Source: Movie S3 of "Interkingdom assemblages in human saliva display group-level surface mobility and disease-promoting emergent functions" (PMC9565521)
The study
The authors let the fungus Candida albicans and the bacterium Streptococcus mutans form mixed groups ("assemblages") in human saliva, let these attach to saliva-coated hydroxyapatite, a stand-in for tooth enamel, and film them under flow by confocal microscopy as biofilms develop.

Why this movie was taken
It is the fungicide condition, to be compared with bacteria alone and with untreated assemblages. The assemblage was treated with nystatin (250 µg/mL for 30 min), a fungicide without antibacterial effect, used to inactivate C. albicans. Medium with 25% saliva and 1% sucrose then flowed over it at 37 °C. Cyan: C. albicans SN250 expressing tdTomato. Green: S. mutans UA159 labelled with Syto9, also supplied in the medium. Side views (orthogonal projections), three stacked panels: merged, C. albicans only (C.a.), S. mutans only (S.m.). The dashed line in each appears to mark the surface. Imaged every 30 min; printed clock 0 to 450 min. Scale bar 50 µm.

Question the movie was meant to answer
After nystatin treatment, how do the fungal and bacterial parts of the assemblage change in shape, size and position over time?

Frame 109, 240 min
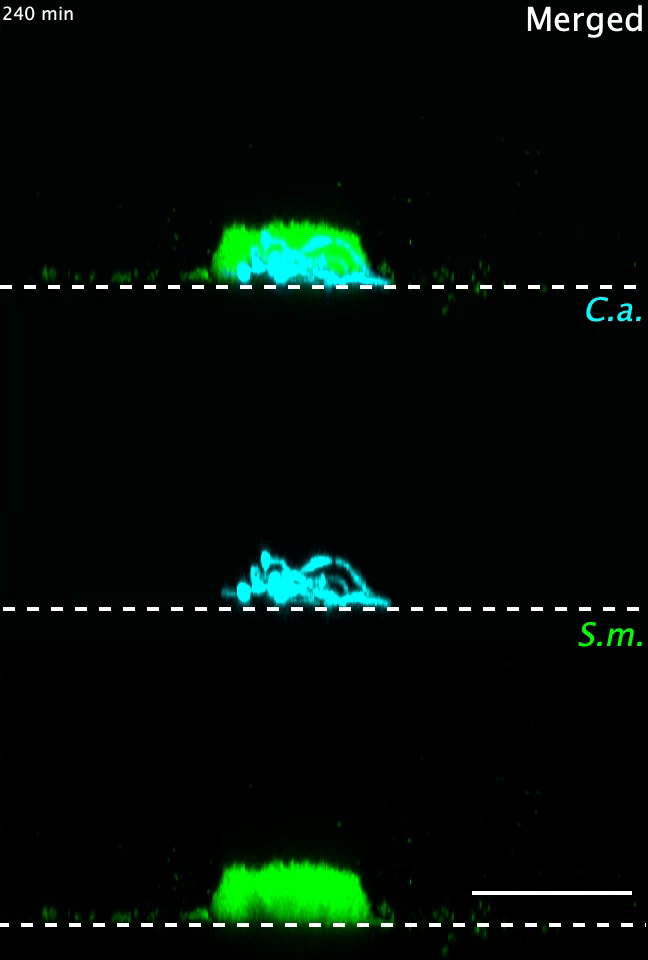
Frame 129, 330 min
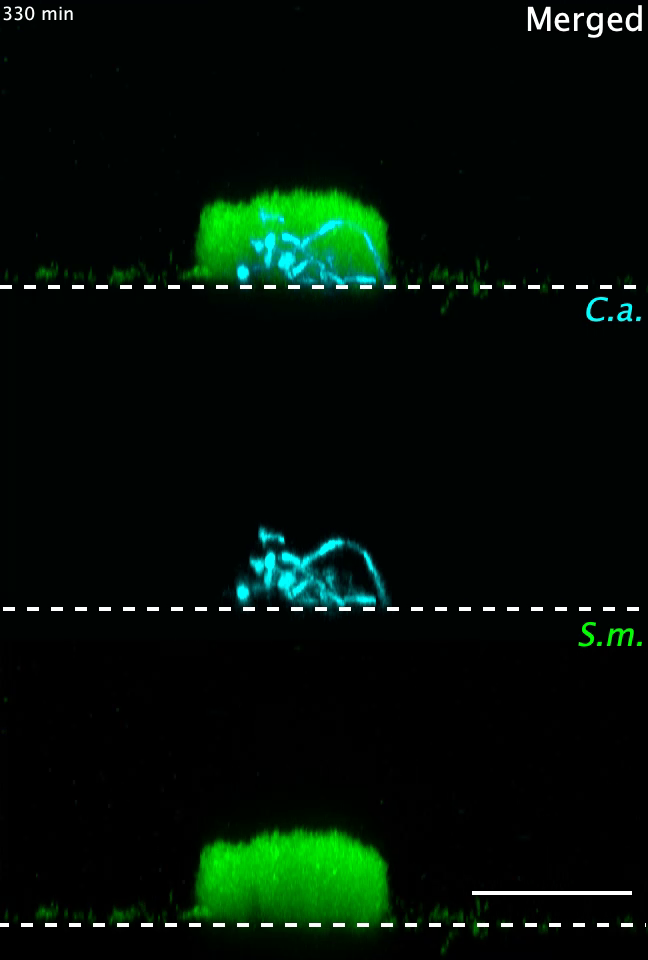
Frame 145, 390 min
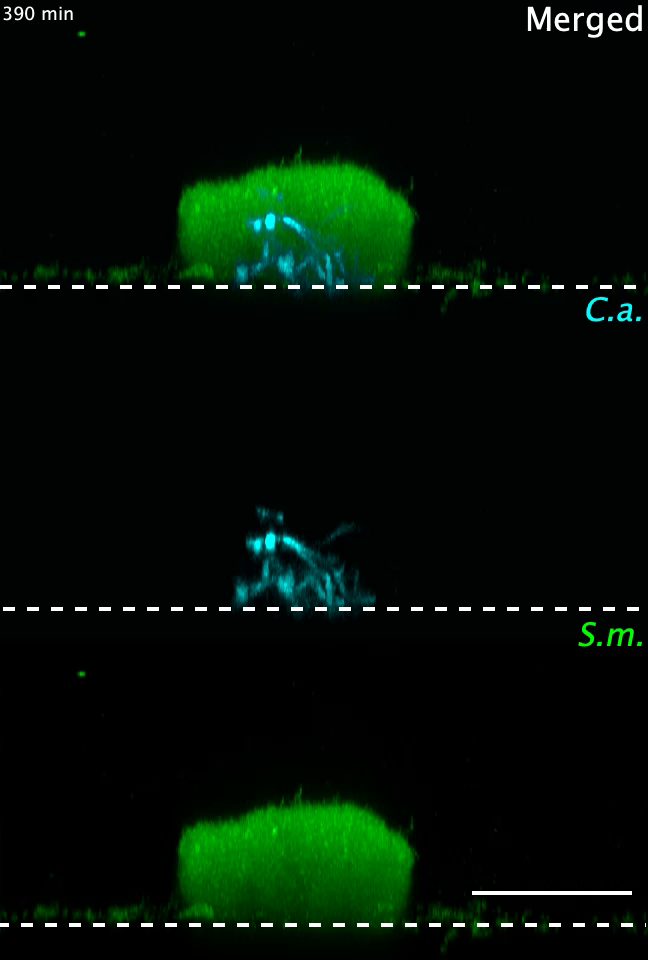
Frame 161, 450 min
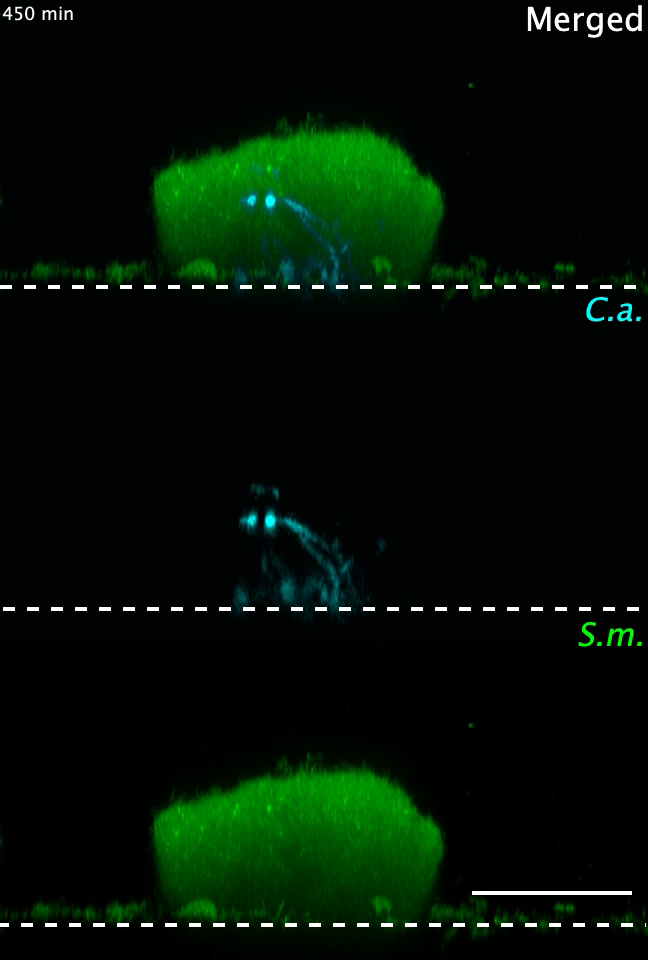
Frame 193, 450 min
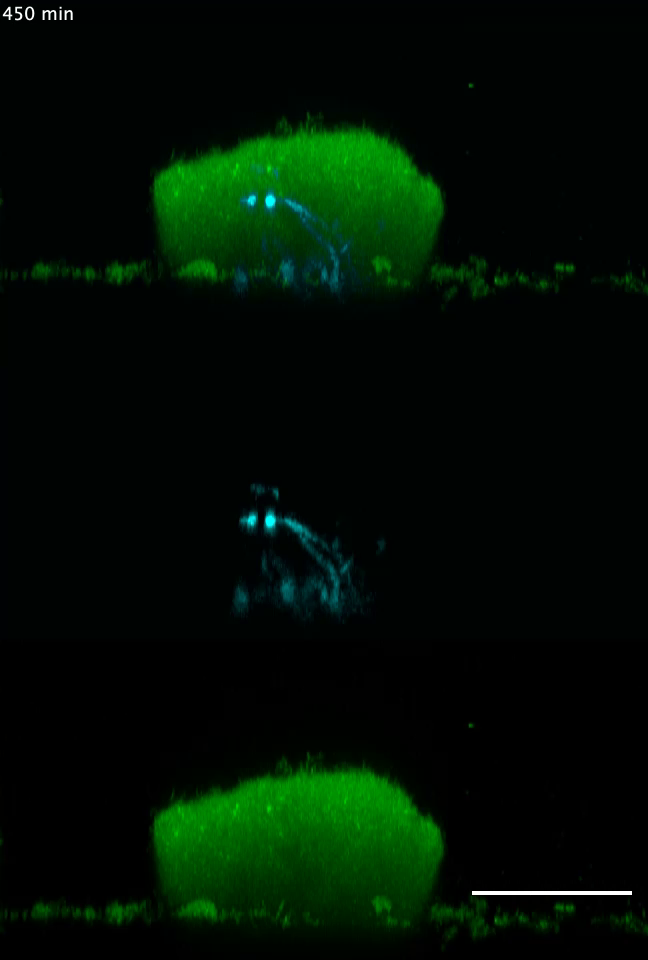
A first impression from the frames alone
The dome grows in height mostly beneath the lifted fungal cells, while the layer above them hardly thickens. The fungal cells act as fixed markers inside the bacterial mass. From 330 to 450 min the bright mid-height pair rises at a nearly constant pace, from roughly 14 to 27 µm above the surface (about 3 µm per 30 min). The bacterial layer directly above it stays near 15-17 µm. The topmost fungal fragment rises by about the same amount as the pair, so the space between them barely stretches. Uniform growth would have roughly doubled the layer above as well. Growth led by the best-fed outer bacteria would have buried the pair without lifting it. Two explanations fit: S. mutans and its matrix expand mainly upward in the lower half and sideways in the upper half, or the crown also grows but sheds cells into the flow at a matching rate. A vertically growing base under a laterally spreading top would be a notable way for a dental biofilm to build height. Heights are approximate and come from one side view.

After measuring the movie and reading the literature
Dental biofilm dome also thickens above lifted fungus
In one growing dome of tooth-decay bacteria, the layer above lifted fungal cells thickened by about a third while the part below nearly doubled, so height gain leans towards the lower half but the top is not standing still.

The dome is a mass of Streptococcus mutans around Candida albicans cells treated with nystatin. The first reader used two bright fungal cells as landmarks and concluded that the dome gains height mostly beneath them while the layer above hardly thickens. All that follows concerns one dome seen in one side projection. An automated test of the faint bacterial speckles failed its own control, since mirrored images linked almost as well as real ones, so only landmarks recognisable by eye are used.

The rise is real. The right-hand fungal cell goes from 14.8 to 27.5 µm between 330 and 450 min in nearly equal steps. The layer above it is not constant: it goes from 14.5 to 18.9 µm, a stretch of 1.31, against 1.86 below and 1.59 for the whole column. Three brightness thresholds agree. The layer above thickened for four of four recognisable markers, by 1.31, 1.38 and 1.46 over the whole period and by 1.10 for the left fungal cell from 360 min.

The markers do not all behave alike. Two bacterial spots at about three quarters of the height kept their relative height, as uniform stretching predicts. The two fungal cells near half height crept up (0.50 to 0.59 and 0.51 to 0.62), which means extra vertical stretch below them. Other measurements also favour the first reader: the gaps from the pair to the upper spot and to the topmost fragment stretched only about 1.2 and 1.1, pooled texture speeds at mid height were nearer to crown speed than to uniform stretch, and a fungal cell at the base did not rise. Against that, texture in the last interval moved in proportion to height.

Sideways, the two spots moved apart by 1.54 while the lower dome widened by about 1.3-1.4. Stretch therefore seems more upward below and more sideways above, which is one of the first reader's two explanations. Whether the base is held by adhesion, and whether cells grow equally fast at all heights, was not tested; the depth axis is invisible. Shedding is not needed but was not measured. Surviving fungus may help lift the pair: after 20 min of nystatin the supplement shows incomplete killing inside assemblages.

The bacteria-only movie could not test the interior. The source figures show the centroid, biovolume and coverage, not internal stretch. The nearest paper tracks beads lifted by buckling in S. mutans; what remains new is the comparison above and below markers in an isolated dome. Tracking in the full 3D stacks is needed.

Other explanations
1. Growth mostly beneath the markers with a static crown (original headline): about 10% in strict form. Against: 4 of 4 markers have a thickening layer above. For: about 74% of height gain lies below the right pair cell, which began at 51% of height; gaps just above it stretched little. A real but weaker growth bias below remains possible (about 15%).
2. Outer growth or deposition burying markers: about 5%. None of the 4 markers above the base falls in relative height.
3. Crown growth balanced by shedding: about 5%. Not needed as the crown thickens; not tested, no effluent data; loose filaments at the top are seen.
4. Residual fungal pushing: about 10%. Fig S8B shows about 1.7 log10 reduction after 20 min in assemblages, and Fig S8A many unstained cells, so survivors are likely; this movie used 30 min. Punctum B, beside the visible fungus, also rises, 1 of 1 such marker. Not tested with dead fungus.
5. Buckling over a fluid pocket: about 5%. Reported where S. mutans neighbours collide. Base dims smoothly, which depth attenuation also explains; not excluded.
6. Depth mixing in the projection: cannot be excluded; the full stacks were not available and this limits every ratio.

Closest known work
Nearest: PMC13101519 (opened, passages): S. mutans with 1% sucrose in a flow cell; tracked beads are carried upward when neighbouring microcolonies collide and buckle, and glucan is proposed to push the biofilm upward. Same: markers lifted inside S. mutans biofilm. Left as new: comparison of stretch above and below markers in one isolated dome.
PMC8599862 (opened, passages): Vibrio cholerae puncta; linear velocity field without adhesion, and with adhesion a central in-plane growth void whose offspring go upward. Same kind of idea; differs in organism and in analysing the basal plane.
PMC7070081 (opened, passages): S. mutans microcolony volumes and matrix-dependent verticalisation; the passages read show no internal strain.
PMC12247187 (opened, passages): active-fluid model of colony height fed from below, unlike here.
PMC5569112 (opening only): osmotic matrix swelling in V. cholerae.
PMC12022157 (not openable): two-stage S. mutans biofilm expansion, untested.

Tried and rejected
Automated punctum linking: rejected, as the mirrored null kept almost as many chains (22-29 against 30-32 per step). It removes my earlier use of puncta C and D and of the four-point lateral fit. Texture matching: only the last interval usable. S1 interior tracking: inconclusive. First centroid script failed on saturated pixels, corrected in a check. Drift: dashed line fixed; surface debris mean row moved 1.7 px (0.5 µm) as debris grew, too little for a 12.7 µm rise. Threshold choice: does not change the sign. Bacterial saturation limits internal tracking to about 330-450 min.

